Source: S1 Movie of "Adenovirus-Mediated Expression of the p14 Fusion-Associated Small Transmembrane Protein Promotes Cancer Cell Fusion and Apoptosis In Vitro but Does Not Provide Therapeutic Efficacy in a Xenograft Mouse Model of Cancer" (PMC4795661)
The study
The authors build adenovirus (Ad) vectors deleted of early regions 1 and 3 that carry the reptilian reovirus p14 fusion-associated small transmembrane (FAST) protein, and test their effects on cultured human cells and on tumours in mice.

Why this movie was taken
It is the comparison for a matching movie of cells given a vector carrying both FAST and RFP. Here human 293 cells, which supply the missing E1 functions so that the vector can replicate, are infected with AdRFP (no FAST) at a multiplicity of infection of 1. Grey is the transmitted-light image of the cells; red is monomeric red fluorescent protein made from the vector under a CMV promoter, so it reports vector gene expression. Single field, 20x objective, 37°C, 5% CO2. Filmed from 12 to 46 h post infection; the printed clock (h:min:s) starts at 0 and ends near 34 h, with 69 frames, so about 30 min apart. No scale bar.

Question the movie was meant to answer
How do the appearance and arrangement of the cells, and the red signal, change over time after infection with the vector lacking FAST?

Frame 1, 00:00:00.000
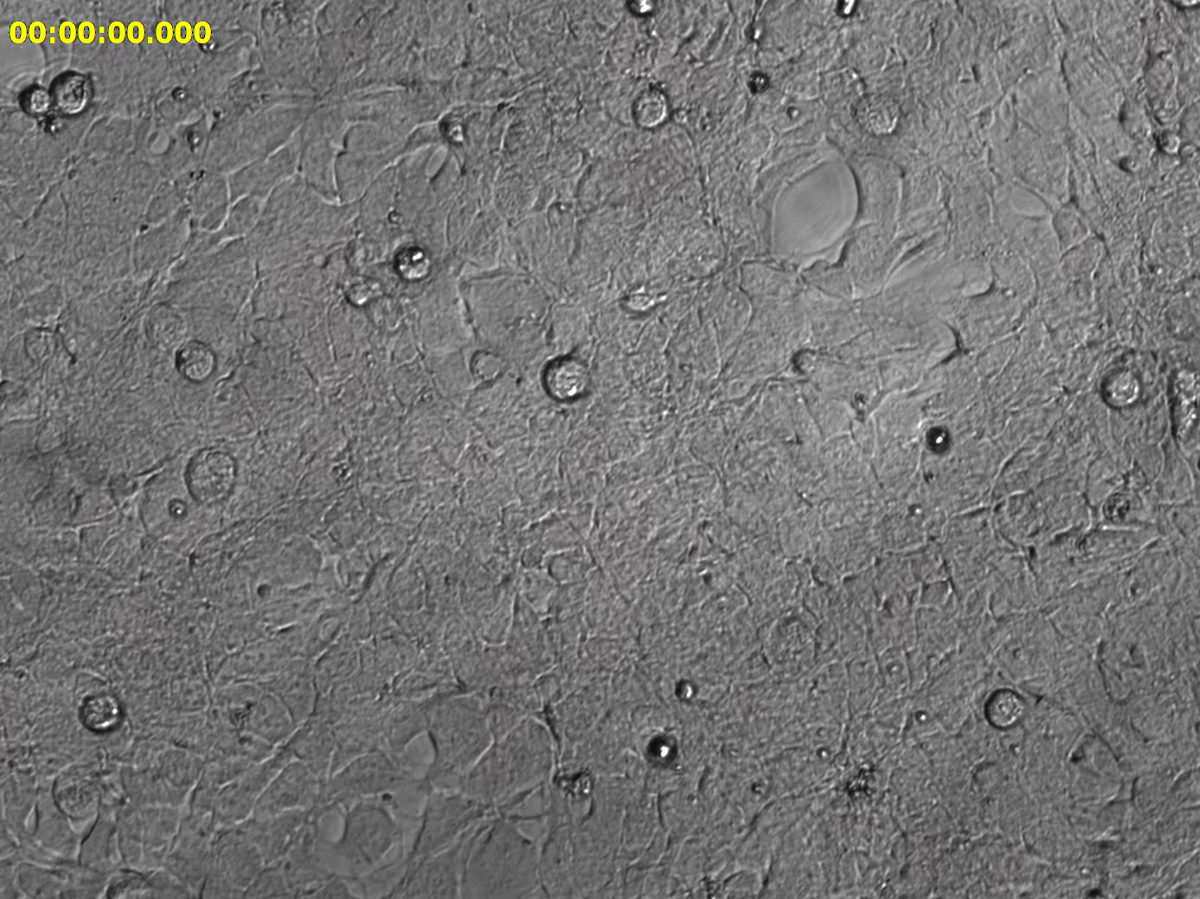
These human 293 cells form a nearly confluent, adherent epithelial-like sheet, with thin, flattened neighbours pressed together along faint borders and one smooth, cell-free gap still open between them. 293 cells carry integrated adenovirus E1 genes, so they supply the E1A and E1B proteins that AdRFP lacks. The vector can therefore replicate its DNA, assemble progeny in the nucleus and eventually kill its host. At a multiplicity of 1, Poisson statistics predict that about 63% of cells received at least one infectious particle, leaving the rest for later spread. Because the vector carries no FAST protein, nothing it encodes should drive neighbouring plasma membranes to fuse. The movie thus asks what replication and RFP expression alone do to the sheet.

At clock zero, 12 h after infection, the monolayer looks largely intact, without widespread rounding or detachment. Scattered rounded cells sit in or on it; the larger, granular ones could be in mitosis or loosening their attachment, while the small, dense, refractile bodies are probably dead cells or fragments. No RFP is detectable. Vector genomes may already be transcribed, but RFP must be translated, fold and mature its chromophore before enough accumulates to be seen, so this absence does not mean the cells are uninfected.

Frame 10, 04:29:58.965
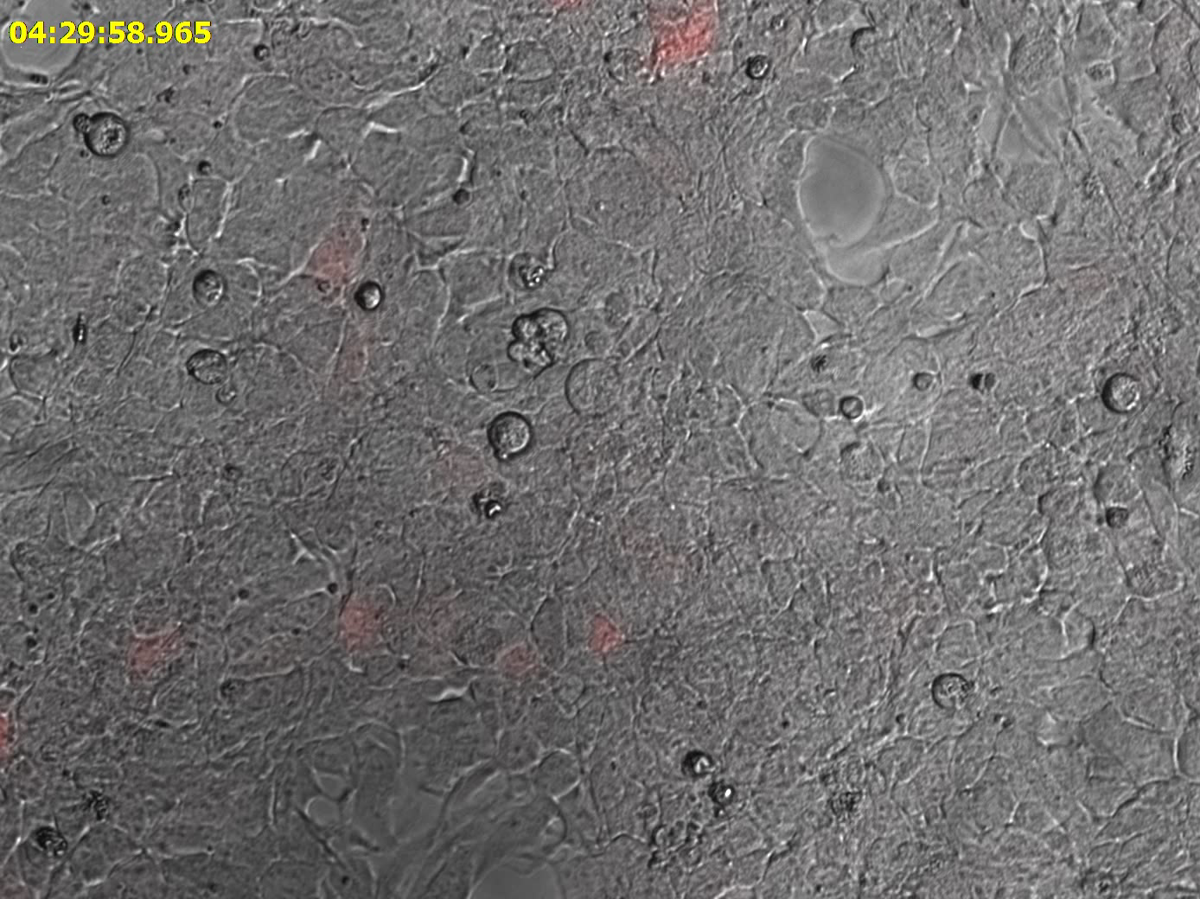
Vector gene expression has become detectable in the first cells. RFP appears faintly near the top edge at about 1.5 h (13.5 h after infection), brightens there, and emerges in several scattered cells or small patches by 4.5 h. The staggered onset and unequal brightness probably reflect different incoming genome numbers and entry times, with vector DNA replication adding CMV-RFP templates. Fewer cells are visibly positive than the predicted 63%, so many infected cells are probably still below detection. Spread from these cells is unlikely this early, since progeny must first be assembled and released.

The sheet stays attached, with boundaries preserved and no spreading syncytium. Beside the persistent gap, an RFP-negative cell rounds up, becomes a pair of rounded cells at 2 h and is replaced by flattened cells by 3 h, probably a division. The gap next to it, and small openings low in the sheet, enlarge until about 2.5–3.5 h and are smaller again by 4.5 h, so neighbouring cells can still spread back over bare substrate. Near the centre, a clustered, blebbed cell may be dying, but scattered death was already present, so this is not yet clear viral cytopathic effect.

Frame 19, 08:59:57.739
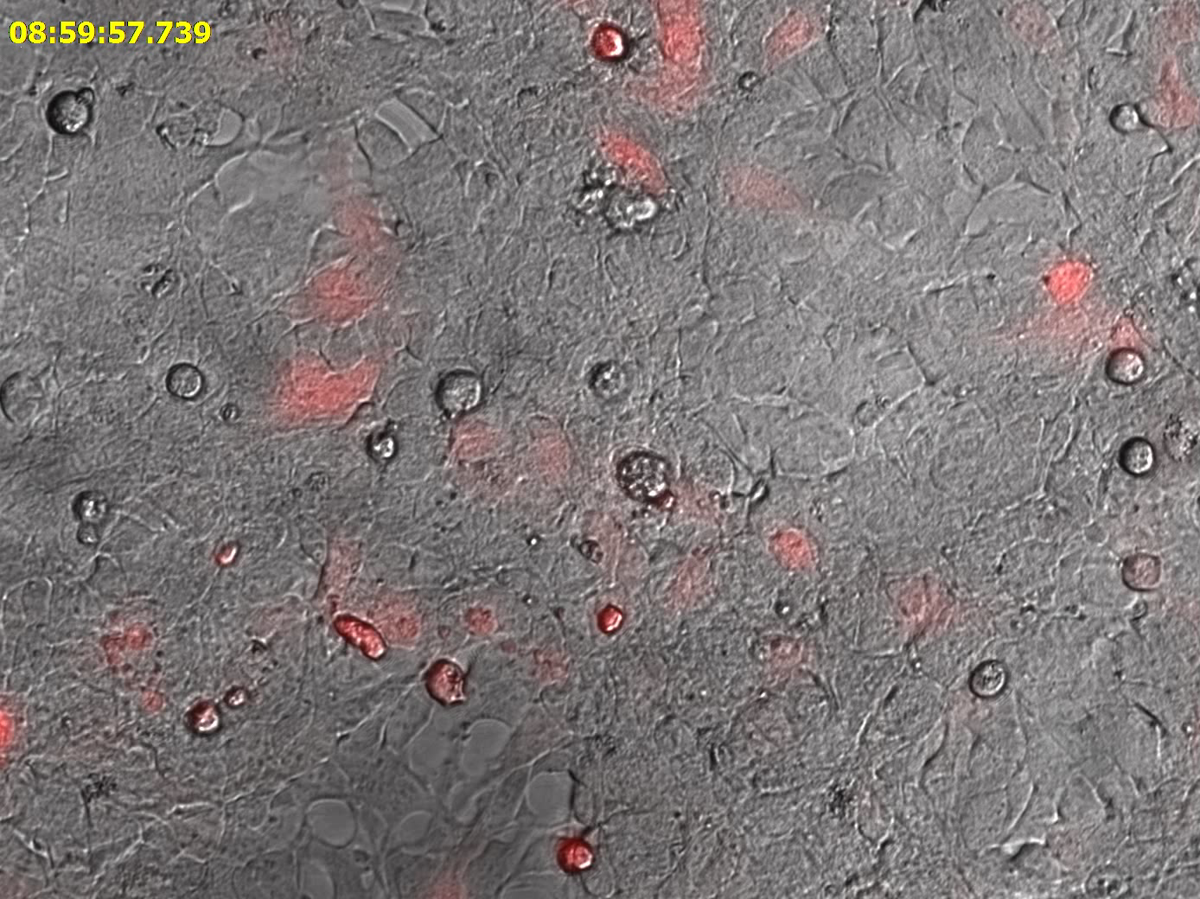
Vector gene expression is rising steeply, and some of the expressing cells are now failing. Between 16.5 and 21 h after infection, RFP strengthens in most cells already positive and appears in many new ones, so the visibly positive area grows from roughly 1% to 9% of the field. These are probably still mainly first-round infections crossing the detection threshold, as genome replication multiplies CMV-RFP templates.

From about 7 h on the clock, several RFP-positive cells round up into compact, refractile bodies, in the lower left and then at the top edge. One flat positive cell in the lower left is intact at 8 h and in small pieces by 8.5 h. This fits early cytopathic effect, although unlabelled cells also round up, and mitosis or background death could explain some cases. Rounding also concentrates RFP in the light path, so their brightness overstates synthesis.

Cells without visible RFP still cycle and spread. The old gap closes by 6.5 h. Another RFP-negative cell nearby rounds up at 6.5 h, is a pair at 7 h and has flattened by 7.5 h, probably a division, and the opening left beside it refills by 8.5 h. Flat positive cells stay as separate patches with no expanding syncytium.

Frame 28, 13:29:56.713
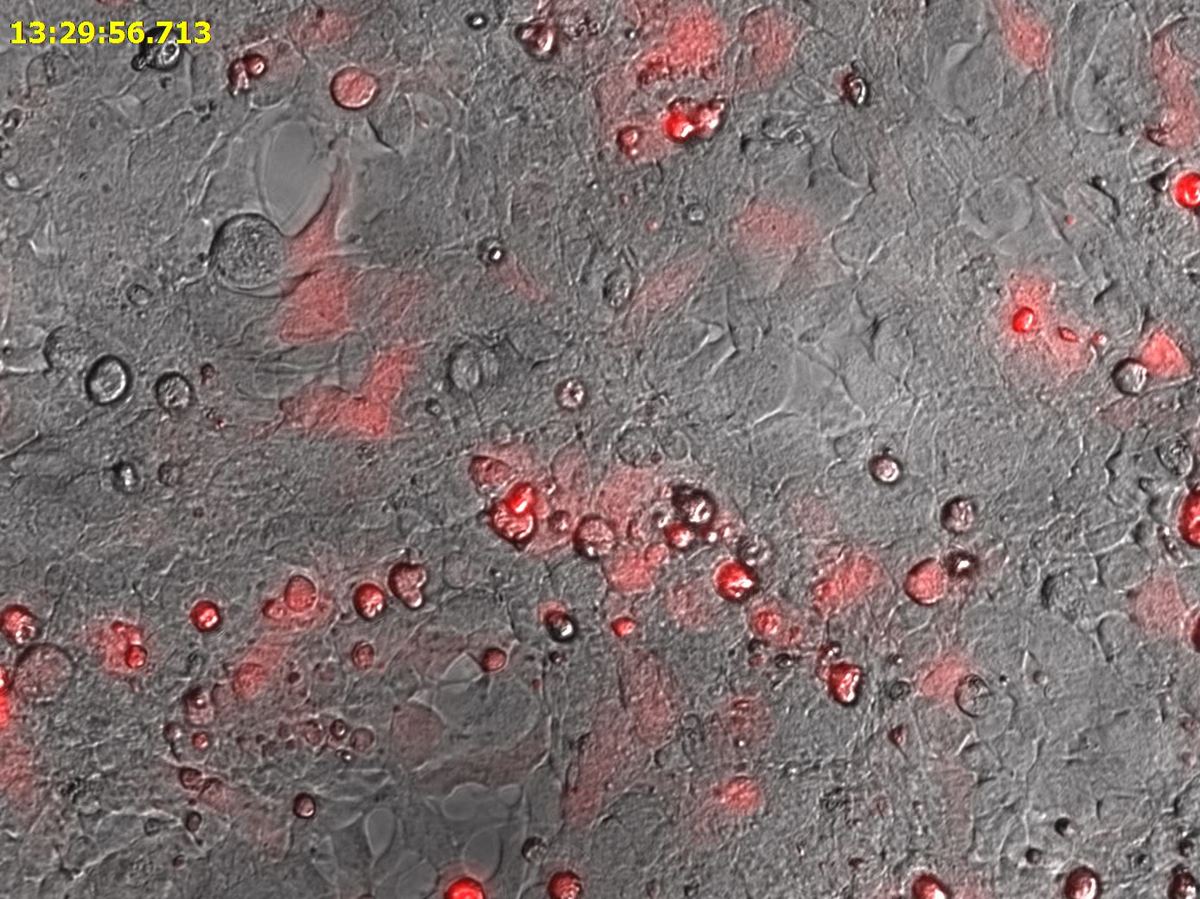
Infected cells are now failing faster, one at a time, while vector expression keeps rising. Between 21 and 25.5 h after infection, more cells cross the RFP threshold. In the centre, a weakly positive flat patch brightens, then a cell at its edge rounds by about 10 h. By 13.5 h several compact, refractile RFP-positive bodies sit on or beside it. Near the top, a positive cell gives way to a cluster of rounded bodies, which becomes irregular by 11 h. Strings of small positive fragments collect in the lower left, as in apoptotic-like breakup.

This strengthens the case for cytopathic effect, since rounding and fragmentation now fall mostly on positive cells. Yet positive cells in the upper left stay flat, so timing varies, probably with vector dose. Patches of adjoining positive cells break into individual bodies rather than merging. Most new signal is probably still first-round infection; in other work, E3-deleted vectors lacking adenovirus death protein lyse cells slowly, delaying virus release.

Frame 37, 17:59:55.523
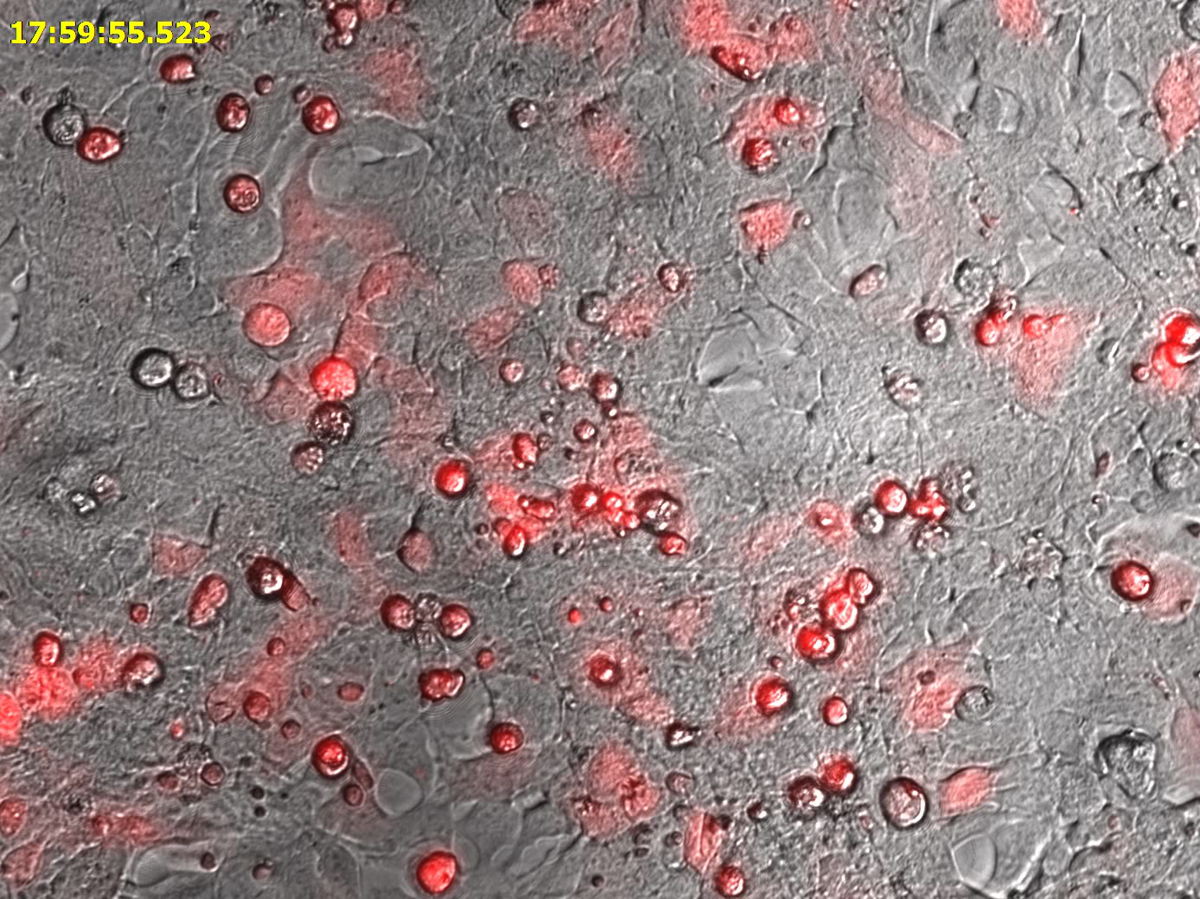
Cytopathic effect is now reaching cells that had seemed resistant, while the vector keeps switching on in new ones. Between 25.5 and 30 h after infection, the long-flat RFP-positive cells in the upper left begin to fail: one has rounded by 15 h on the clock and a second by 16 h, and both apparently remain round at 18 h. Mitotic rounding usually lasts about an hour, so late infection, with loss of cytoskeletal tension and adhesion, is the likelier cause. Their smooth outlines suggest an earlier stage than the shrunken, fragmented bodies at the centre and lower left.

Fainter flat positive cells appear across the upper half, probably slow or low-dose first-round infections; a few second-round infections are now possible but cannot be distinguished. Rounded positive bodies shift between frames, as expected when attachment weakens. Two that touch below the centre seem to part again by 17 h, so contact does not lead to fusion. Most unlabelled neighbours remain spread, keeping the sheet largely continuous.

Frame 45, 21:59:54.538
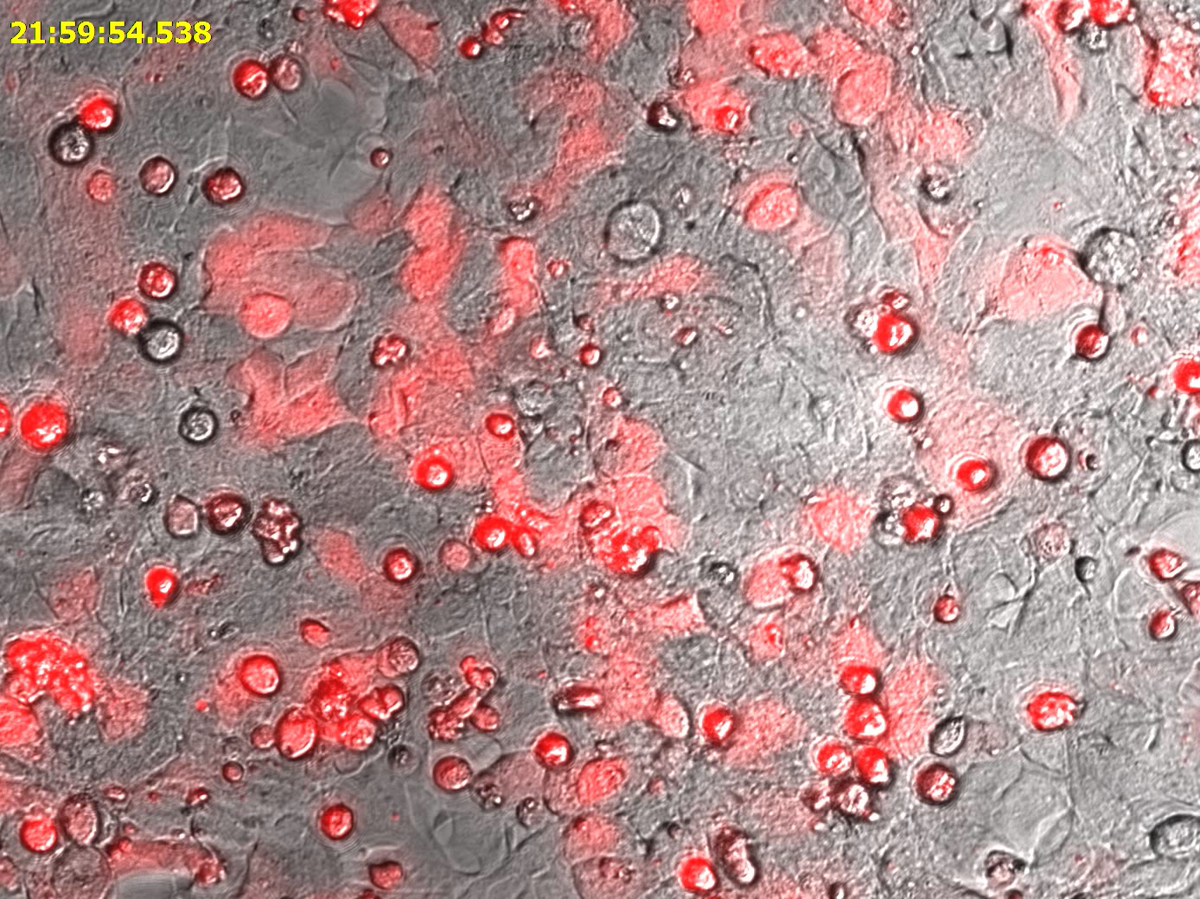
Infected cells continue through a late phase in which RFP accumulates, they round up, then break apart, each on its own schedule. Between 30 and 34 h after infection, flat cells from the upper left to the centre become more strongly positive, as expected if replicated genomes keep supplying CMV-RFP templates. Mean RFP rises by about a third between 18 and 21.5 h on the clock; the further jump of about 1.5-fold across the whole field between 21.5 and 22 h is almost certainly an imaging change, because cells of every kind brighten in a single frame and the slow rise then resumes.

In the lower left, a large, smooth positive cell stays round at 20–20.5 h, then becomes a cluster of blebs by 21.5 h, so disassembly can be fast once it starts. Of the two upper-left cells that rounded earlier, one shrinks into a compact, drifting body while the other stays rounded, which makes ordinary mitosis unlikely for either.

Two unlabelled round cells separate by 20 h. One later touches a positive cell yet stays RFP-free, but it has been round for more than 8 h and may be dead, so this is weak evidence against fusion. Positive patches probably enlarge because neighbouring cells switch on, and no syncytium is evident.

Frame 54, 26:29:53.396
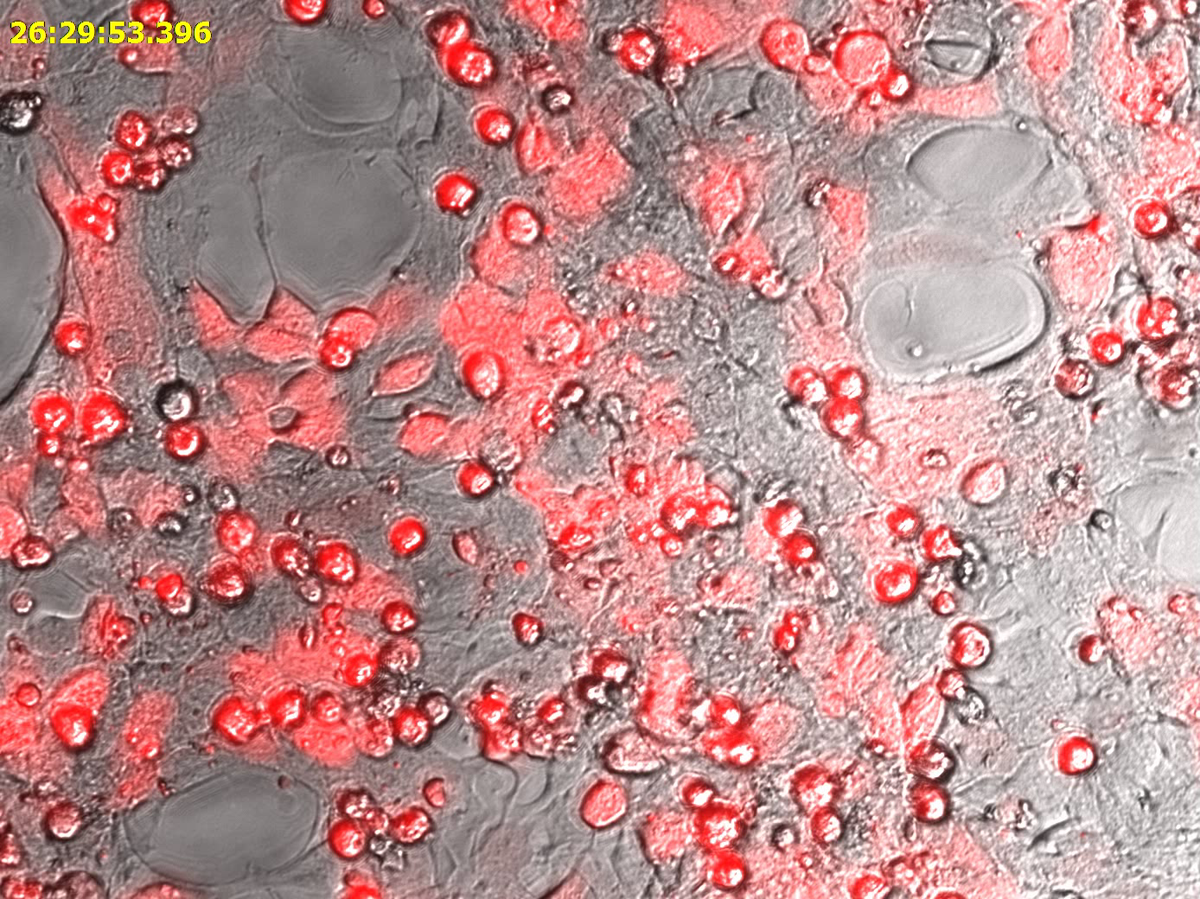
The sheet is losing mechanical integrity: between 34 and 38.5 h after infection, scattered cell loss gives way to retraction of the monolayer. Smooth, apparently cell-free openings widen, fastest after about 24 h on the clock, from under 2% of the field to about 8% by 26.5 h. The large upper-left one grows from an already thin area, and its lower rim of RFP-positive cells is drawn from broad, flat shapes into points joined by curved edges, with a thin strand left across the gap. This shape suggests cells still pulling on a few attachment points while adhesion around them fails, probably because late infection disrupts the cytoskeleton and adhesions. Some edges remain mobile: a band of cell material divides the upper-right opening by 26.5 h.

More RFP-positive cells have rounded, singly or in clumps, and some flat patches separate into spindle-shaped cells, the opposite of syncytium formation. On the rim of the upper-left opening, two rounded positive cells press together at 24–24.5 h, yet by 25 h one blebs and breaks up while its partner stays smooth. They either never shared a cytoplasm or had just divided; in both cases death stays within one cell. Between the openings the sheet still forms one connected layer.

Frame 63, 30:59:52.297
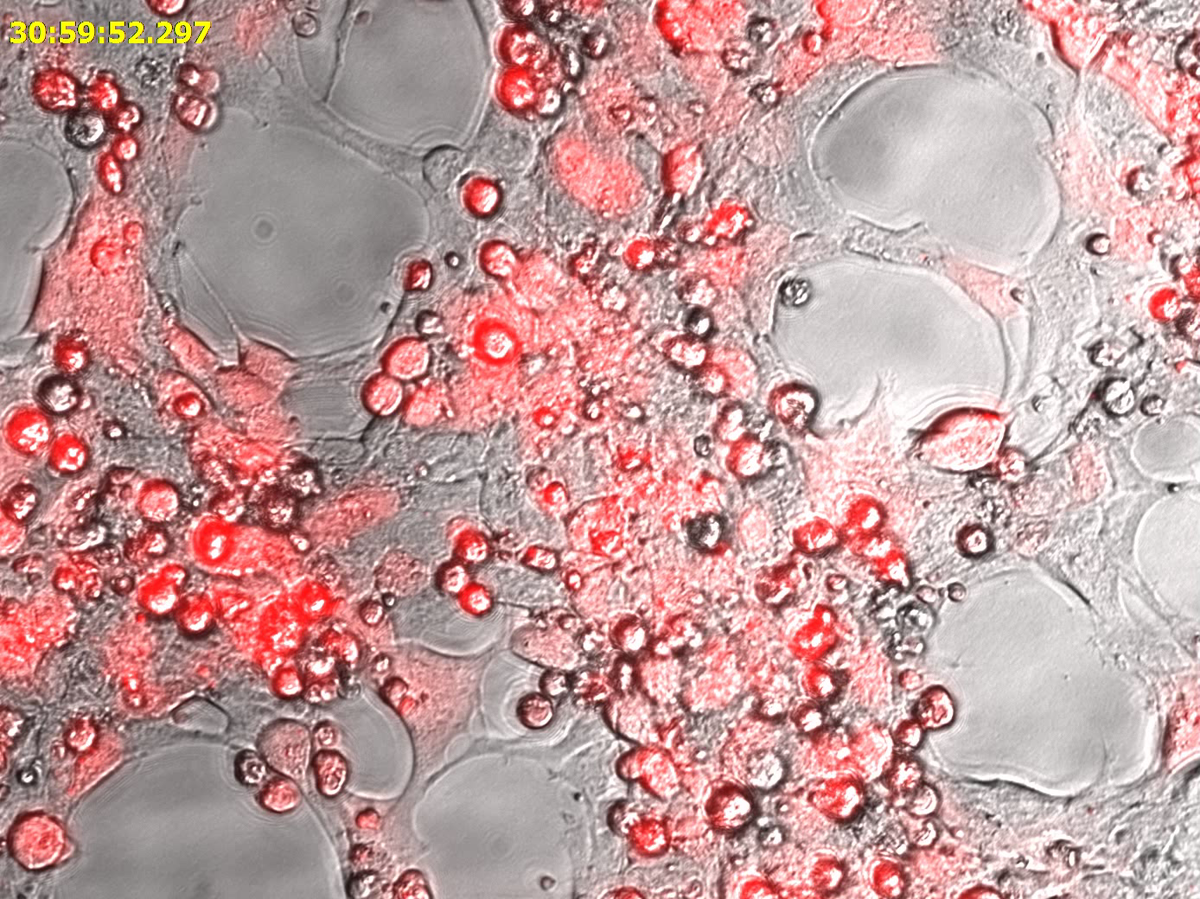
The monolayer is becoming a perforated network: between 38.5 and 43 h after infection, cell loss and contraction open it faster than the remaining cells can cover, and openings grow from about 8% to nearly 20% of the field. The cell layer between them nevertheless stays connected. The lower upper-left opening grows, its thin strand swinging to one corner until only a short remnant is left at 31 h, while the broader RFP-negative bridge above it thins but holds. A second opening appears along the bottom and another in the lower right, growing mostly after 28 h on the clock. Their smooth, curved rims suggest that residual actomyosin tension persists while adhesion fails. Beside the right-hand openings, an RFP-positive cell stretched between gaps at 29–30 h shortens into a lens by 31 h, probably after losing anchorage points.

In the lower left, a flat positive patch turns into a bright clump of rounded cells by 28 h. Separate round outlines remain or reappear by 31 h, so this is crowding and overlap rather than clear fusion. Many positive cells remain flat, so death is still asynchronous. The field-wide dimming of RFP by a fifth at 30.5 h occurs in one frame and is probably an imaging change, not loss of protein. Second-round infection is plausible but unproven.

